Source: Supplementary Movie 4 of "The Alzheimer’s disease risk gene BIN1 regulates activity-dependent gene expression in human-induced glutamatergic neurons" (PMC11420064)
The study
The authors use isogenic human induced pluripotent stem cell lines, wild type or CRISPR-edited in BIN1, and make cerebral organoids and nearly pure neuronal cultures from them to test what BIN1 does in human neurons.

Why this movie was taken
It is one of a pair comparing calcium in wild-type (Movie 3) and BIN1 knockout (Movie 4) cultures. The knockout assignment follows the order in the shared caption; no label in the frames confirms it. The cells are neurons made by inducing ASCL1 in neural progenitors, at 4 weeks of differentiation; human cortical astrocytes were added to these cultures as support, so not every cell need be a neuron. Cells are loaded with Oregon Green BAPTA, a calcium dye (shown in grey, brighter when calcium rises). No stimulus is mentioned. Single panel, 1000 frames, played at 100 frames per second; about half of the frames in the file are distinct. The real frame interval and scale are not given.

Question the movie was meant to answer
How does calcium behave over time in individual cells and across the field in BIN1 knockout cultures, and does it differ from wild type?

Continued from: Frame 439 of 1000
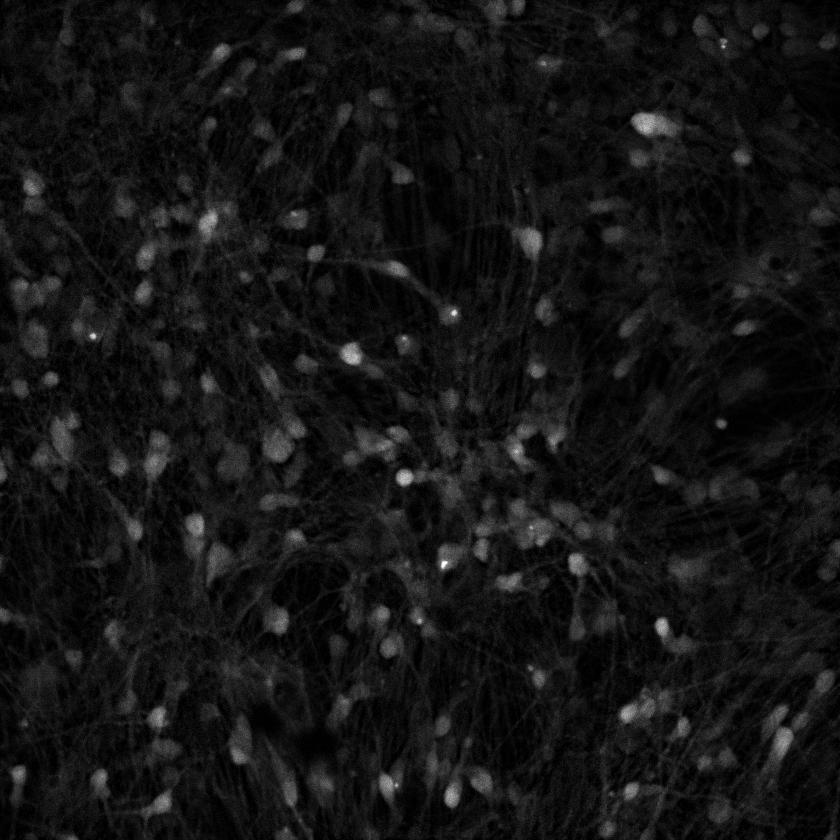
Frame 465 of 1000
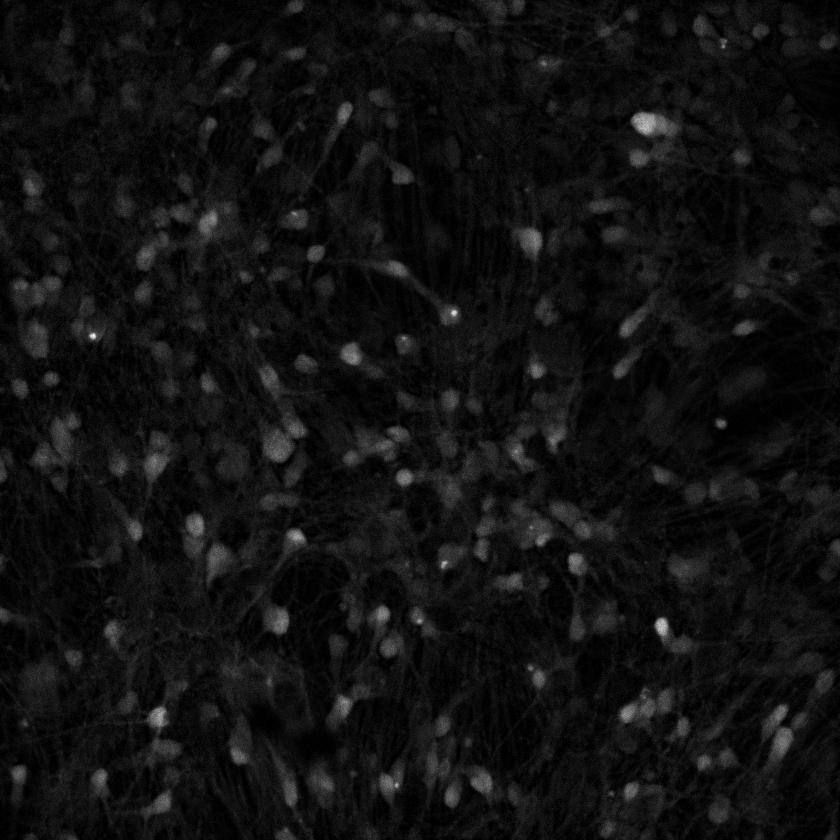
The network is clearing calcium from the latest shared burst while a few neurons fire after it. The mesh fades steadily, and the round neuron below the central pair loses much of its rise by about frame 453. The brighter cell of that pair declines more gradually, and the upper-right pair is still high at 465, so clearance or continued firing differs between cells.

The neuron below and left of centre brightens by 443, peaks around 448 to 452 with its descending process lit, then eases. Its delays after burst onset have ranged from about 14 to 50 frames, which fits a loose bias toward firing afterwards better than a fixed relay. The tapered neuron above and left of centre also brightens at about 443, process included, and is still high at 465. It fired about as soon after the burst near 165, so delayed synaptic drive or rebound excitability is plausible. Of the two elongated neurons right of centre, the lower rises with the end of the burst near 443 and the upper only around 465, so they are not driven together here.

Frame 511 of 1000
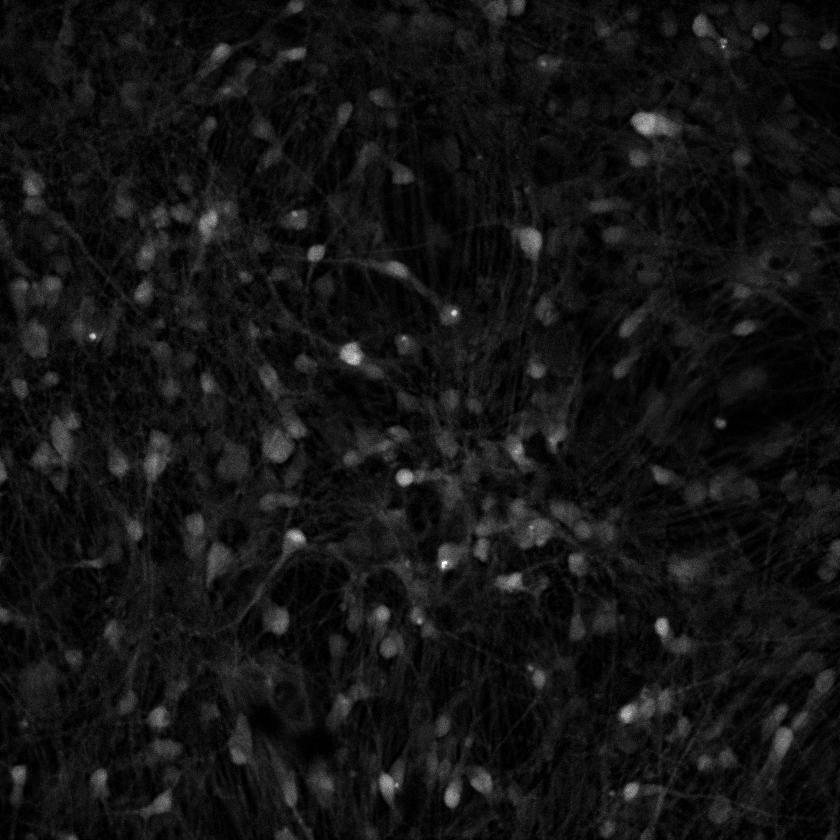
The network fires another shared burst between frames 503 and 511, after clearing calcium from the last one. Calcium jumps together in the fine mesh, the brighter central paired cell, the round neuron below it and their processes, while the isolated spot at the right shows no jump. The onset comes roughly 75 frames after the previous one, again matching the common spacing and favouring a recovery process that resets the network.

The upper-right pair dims through 503 and rises only with the burst, so its apparent lead is not consistent. The neuron below and left of centre now brightens with the burst, its descending process lit, as it did near 255, having followed other bursts; this argues further against a fixed delay, and its drive probably varies from burst to burst.

Beforehand, a cluster left of the round neuron brightens briefly at 473, and a lower-central soma rises by about 496 without recruiting the mesh at once. The tapered neuron above and left of centre and the two elongated neurons at the right recover, ending their late responses.

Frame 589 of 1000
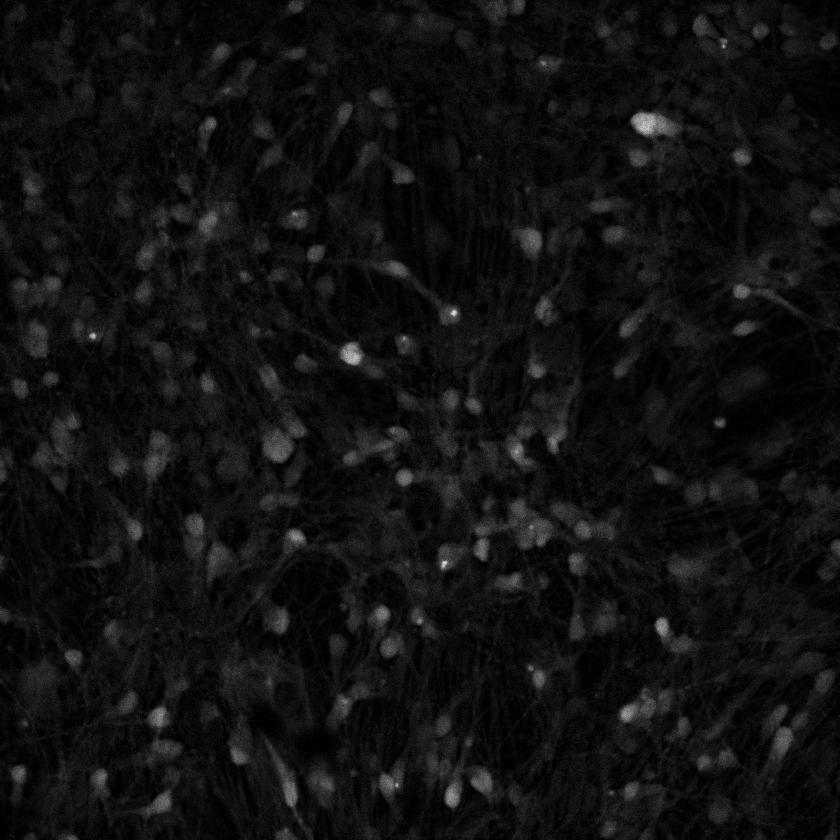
The network clears calcium from the burst at 511, then a subset of its neurons fires again between frames 563 and 576. The mesh and the round neuron below the central pair fade by about 537. The brighter central cell and the upper-right pair decline more slowly, reaching a low around 550 to 563. By 576 both are high again, with the neuron below and left of centre, and a right-hand neuron lights up along its branching process.

This comes roughly 60 to 70 frames after the last onset, near the usual spacing, but the mesh stays flat throughout and the round neuron stays low. Firing in these few cells therefore did not recruit the network, perhaps because many synapses had not recovered.

By 589 the neuron below and left has eased while the central cell and upper-right pair stay high. An elongated lower-central neuron, raised since about 524, still holds calcium, suggesting prolonged firing or slow clearance.

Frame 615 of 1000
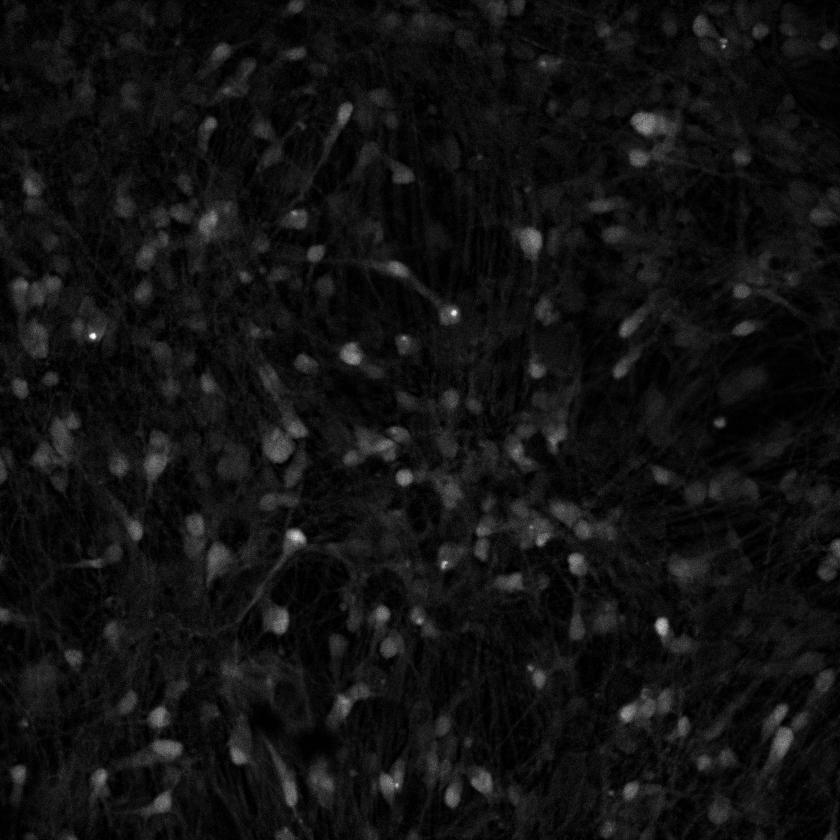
The network fires another full shared burst between frames 589 and 593, about 85 frames after the last one. Calcium rises together in the fine mesh and in the round neuron below the central pair with its short process, and the mesh has largely cleared by 611. The partial event near 576 therefore neither replaced this burst nor reset the rhythm; it may have been early recruitment that failed to spread until more synapses had recovered.

A familiar group then fires late. The tapered neuron above and left of centre brightens by about 601 to 606, and the neuron below and left of centre by 609 to 611, both with lit processes, as after the burst at 439. This repeat strengthens the case for delayed drive or rebound excitability in these cells, although their lags vary. The two elongated neurons to the right are also raised at 615, but both rose with the burst itself and are simply slow to recover or still firing. Meanwhile the brighter central cell and the upper-right pair decline gradually.

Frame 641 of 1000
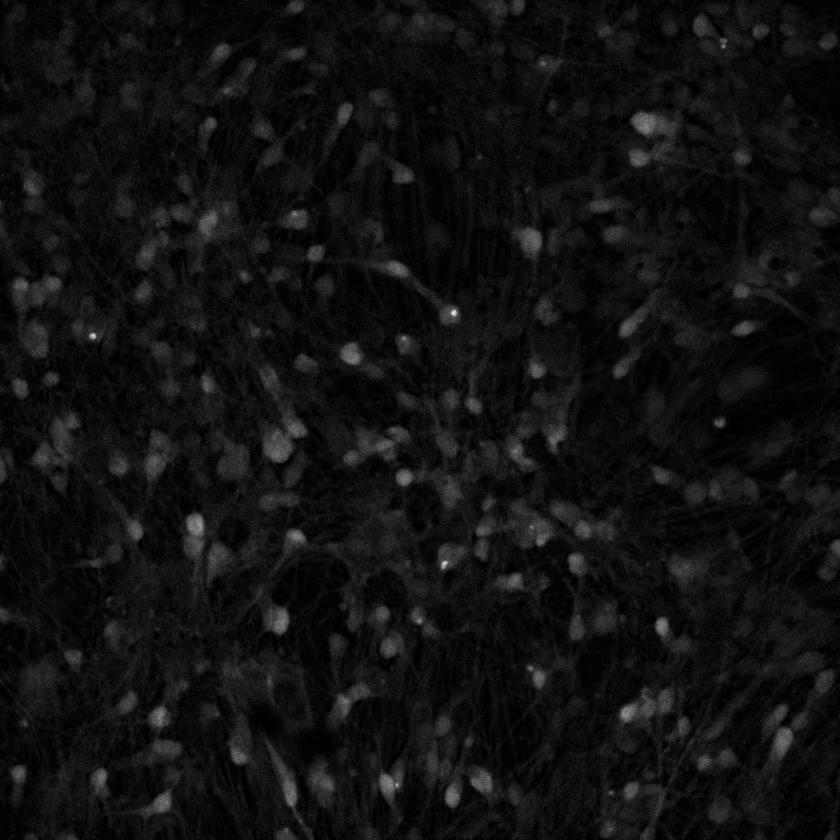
The network is between shared bursts, about 50 frames after the last onset, and single neurons are firing on their own. The neuron below and left of centre stays high to about frame 619, then clears its calcium through 641, its descending and arching processes fading with it. As it recovers, a neuron to its left brightens between 624 and 628 and stays high through 641, with a downward process lit, which fits sustained spiking or slow clearance. It may be the farther-left cell that fired late after an earlier burst. The sequence does not show that one cell excites the other.

The tapered neuron above and left of centre also recovers, while the two elongated neurons at the right fade only slightly. By 641 a small soma just below the centre has brightened with its upright process. The wider mesh shows no shared jump, so these bouts have not recruited the network, perhaps because synapses are still recovering.

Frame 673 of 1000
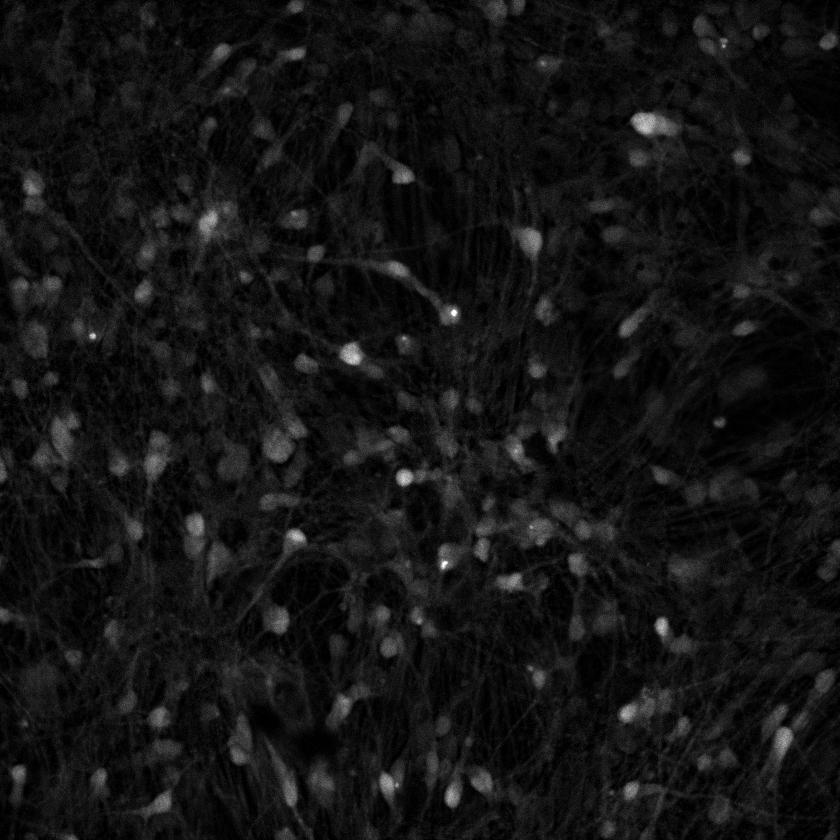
The network fires another shared burst between frames 662 and 668, about 75 frames after the last one. Calcium rises together in the fine mesh, the upper-right pair and a neuron above and right of centre, whose descending process and long, thin arching process also light up. The isolated spot at the right stays steady.

Some neurons activate first. The brighter cell of the central pair climbs from about 649 and is high by 657, and the round neuron below it also rises by 657, then rises again by 673. A right-of-centre neuron lights its slanting process around 652 to 657. This staggered build-up fits a network regaining excitability until recurrent excitation spreads, although it does not identify a trigger. The upper-right pair joins only with the burst, so which cells lead varies.

The neuron below and left of centre lights its process by 662 and its soma by 668, again near burst onset rather than late. The small soma just below the centre, high since the previous interval, holds its signal until about 663 and then falls as the network bursts, so its firing bout ends independently of the shared drive.

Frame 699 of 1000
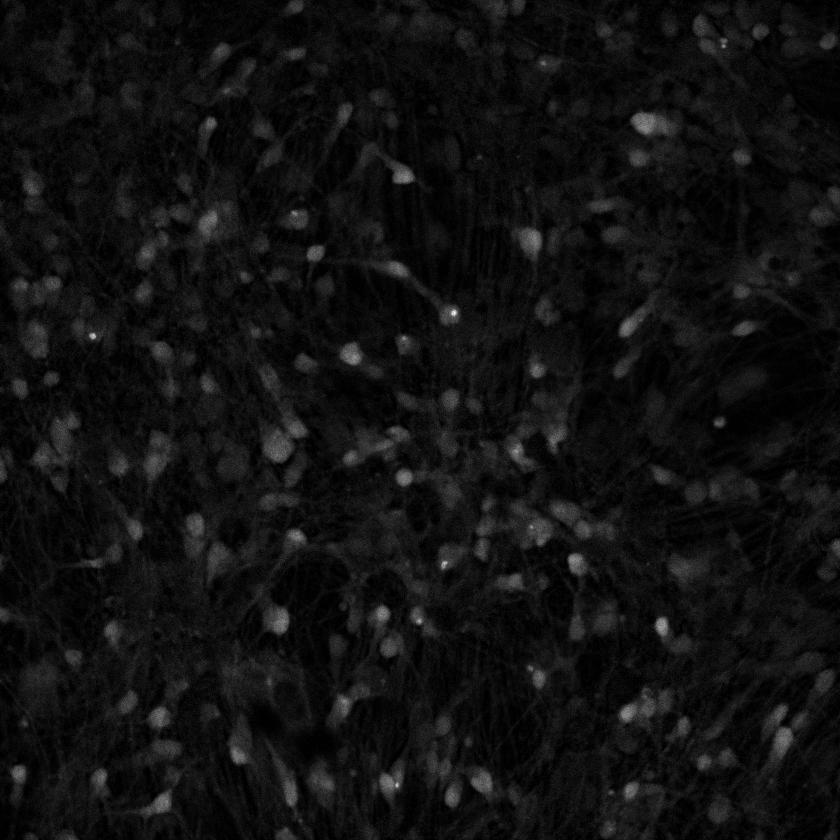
The network is clearing calcium from the shared burst, and compartments again recover at different speeds. The fine mesh has largely faded by frame 686, and so has the thin arching process of the neuron above and right of centre, although its soma dims only gradually. The round neuron below the central pair loses most of its rise by then, while the brighter paired cell and the upper-right pair decline steadily to 699. The neuron below and left of centre also recovers, its descending process fading with it. This time it fired near burst onset with no late bout, which fits variable drive.

A few neurons outlast this decline. Below and right of centre, a soma with a descending process rises with the burst, holds its peak from about 679 to 691, and is falling by 699. A tapered soma at the upper left rises to a plateau by about 685 and keeps it to 699, and a soma above the central pair, raised since about 665, stays flat and high. Such plateaus suggest continued firing rather than slow clearance alone. The cluster left of the round neuron, active after several earlier bursts, stays near rest. None of these bouts recruits the mesh.

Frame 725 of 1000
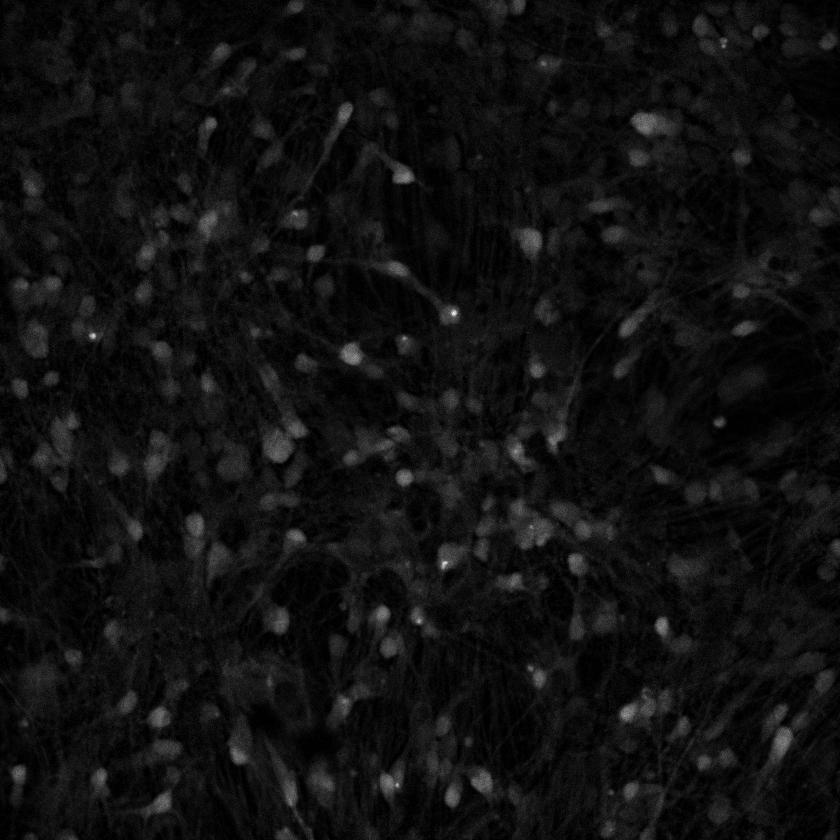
The network is still recovering from the last shared burst, while a few neurons fire separately. The neuron below and left of centre keeps clearing calcium, as does the soma below and right of centre that was raised at 699. The upper of the two elongated neurons at the right also fades. The fine mesh shows no abrupt jump.

The tapered neuron above and left of centre brightens around frames 712 to 716 and stays high at 725, its long process lit toward its far end. Its lag from burst onset is about 50 frames here, against roughly 11 to 14 after three bursts and about 80 after another, so variable synaptic drive or intrinsic excitability fits better than a fixed relay.

At 725, the neuron right of centre lights its slanting process, as a neuron there did shortly before the previous burst, and thin processes near the lower edge brighten too. About 60 frames after the last onset, this may be returning excitability, but it is not yet network recruitment.

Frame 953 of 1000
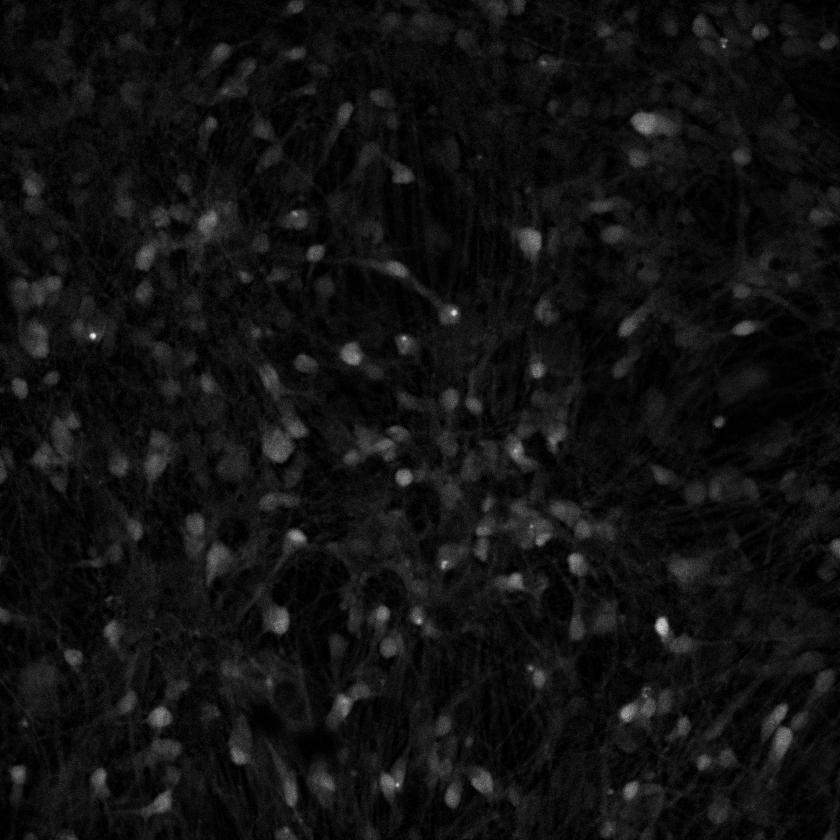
The network keeps producing full shared bursts late in the recording. They begin near frames 735, 835 and 921, so the spacings are about 70, 100 and 86 frames, and each lifts the fine mesh together with the round neuron below the central pair, the upper-right pair, and the neuron below and left of centre with its descending process. That neuron also fires alone around 783 to 803.

Different cells activate first each time. The brighter central cell and an elongated soma below the upper-right pair climb from about 729. Before 835 it is the lower-right oval soma, from about 813, then the round neuron and a small right-of-centre soma near 833. Before 921 the tapered neuron and the central cell rise around 897 to 901, that elongated soma from 913, and the right-of-centre neuron lights its slanting process. The upper-right pair joins without leading. Returning excitability in a few cells thus probably precedes recruitment, though none need be the trigger.

The mesh has largely faded by 953, while the lower-right oval soma stays high. The small soma just below the centre lights its upright process near 931, with the burst as in most others. Without wild type alongside, none of this identifies a BIN1 effect.

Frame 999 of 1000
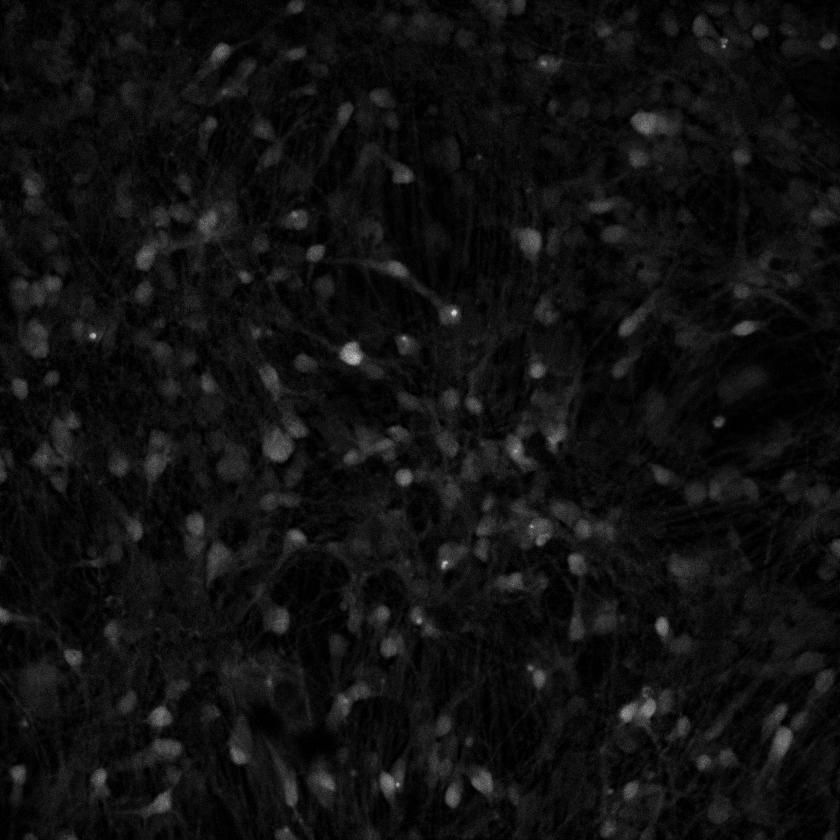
The network ends the recording between shared bursts, clearing calcium while a few neurons fire alone. The upper-right pair and the recruited lower-right soma decline through frame 999, and the neuron below and left of centre fades too.

The brighter central paired cell climbs from about 981 and is high at 991 to 999, its long process lit. It has also climbed well before several earlier bursts, so this may be returning excitability, about 60 frames after burst onset. The tapered neuron above and left of centre stays quiet, having fired before the burst. The neuron at the left that earlier held long plateaus fires only briefly, around 968 to 976, and by 999 an upper-left soma, one in the lower-right cluster and the small soma just below the centre have brightened. The mesh shows no shared jump.

About 78 frames have passed since onset, so the movie stops just as another burst might be due. It shows recurrent, selective network bursts with independent firing between them; whether BIN1 loss alters either needs the wild-type comparison.

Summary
The culture behaves as a recurrent, probably excitatory, neuronal network. Spikes admit calcium through voltage-gated channels, synapses probably spread firing, and pumps and exchangers then clear the load. The movie opens during a shared burst that peaks near frame 7, and eleven more begin near 87, 163, 247, 357, 430, 505, 589, 665, 735, 835 and 921. Each raises the mean signal of the field by about 18–26%, lifts the fine process mesh and recruits roughly half of the brighter somata strongly, while others barely change. After the peak the mesh loses half its rise in 8–10 frames; recruited somata take about 10 at the median, but a quarter take 14 or more.

Onsets are 70–110 frames apart. Synaptic depression and cellular adaptation are proposed to limit bursts in rodent cortical cultures (PMC3795681), and either could set this spacing. In other human stem-cell-derived networks, blocking AMPA or NMDA receptors abolishes synchronised bursts (PMC6761148). A handful of cells fired near 576 without recruiting the mesh, before the full burst at 589. Between bursts individual neurons fire alone, and burst size shows no clear rundown.

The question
Within this culture the answer is clear: individual cells show spontaneous transients at differing times (46–72, 210–223, 330–349), and many also join recurrent shared bursts. The bursts at 163–171 and 430–439, against the quiet at 641 and 999, show the two states.

The comparison is answered only as a description of one field per culture. Movie 3, taken as wild type from the shared caption, shows the same behaviour, but with nine bursts in as many frames, peaks 84–152 apart (mean 116), against twelve here, 70–108 apart (mean 84). Bursts here are thus more frequent and somewhat more regular. Burst width is similar (about 14 against 16 frames), which suggests a similar frame interval, though none is given. The field-average rise is about 13% there and 18–26% here, and more somata here are recruited or fire between bursts, but cell density, focus and dye loading also differ. One field per genotype cannot assign this to BIN1, and the labels rest on caption order. Nor does either movie report L-type channels or calibrated calcium. Raising BIN1 in rat neurons also increased activity, and BIN1 interacts there with L-type channels (PMC7392604), so a simple rule that less BIN1 means less activity does not predict more bursts here.

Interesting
1. The upper-right pair rises 8–22 frames before the mesh in five bursts (those beginning near 87, 163, 247, 357 and 589), and with it or just after in the other six whose onset is recorded. Other cells lead elsewhere, such as the brighter central cell before 589, 665, 735 and 921. Early recruits therefore seem interchangeable; I am fairly sure of the variable lead, but not that any of these cells drives bursts. Silencing or stimulating them optically would test this.

2. That pair's rises are abrupt and flat-topped, lasting 20–34 frames, mostly longer when it leads, and it stays up for about 50 with a brief dip around the burst near 250. The display is not clipped there. Other cells hold plateaus for 40–80 frames, such as the neuron far to the left of centre. This could mean sustained firing, a plateau potential through L-type channels, or saturation of a high-affinity dye. I am confident of the shape and unsure of the cause. Patch recording, a lower-affinity dye and nifedipine would separate these.

3. The tapered neuron above and left of centre is already raised as the movie opens and then fires at about 175, 329, 443, 601, 717 and 897. That is 11–14 frames after three burst onsets but about 52, 62 and 82 after three others, and it skips several bursts. A slow rhythm of its own (114–180 frames), sometimes pulled in by a burst, fits as well as delayed drive. The neuron below and left of centre likewise fires both with bursts and alone. Confidence in an intrinsic rhythm is moderate; glutamate receptor blockers would test it.

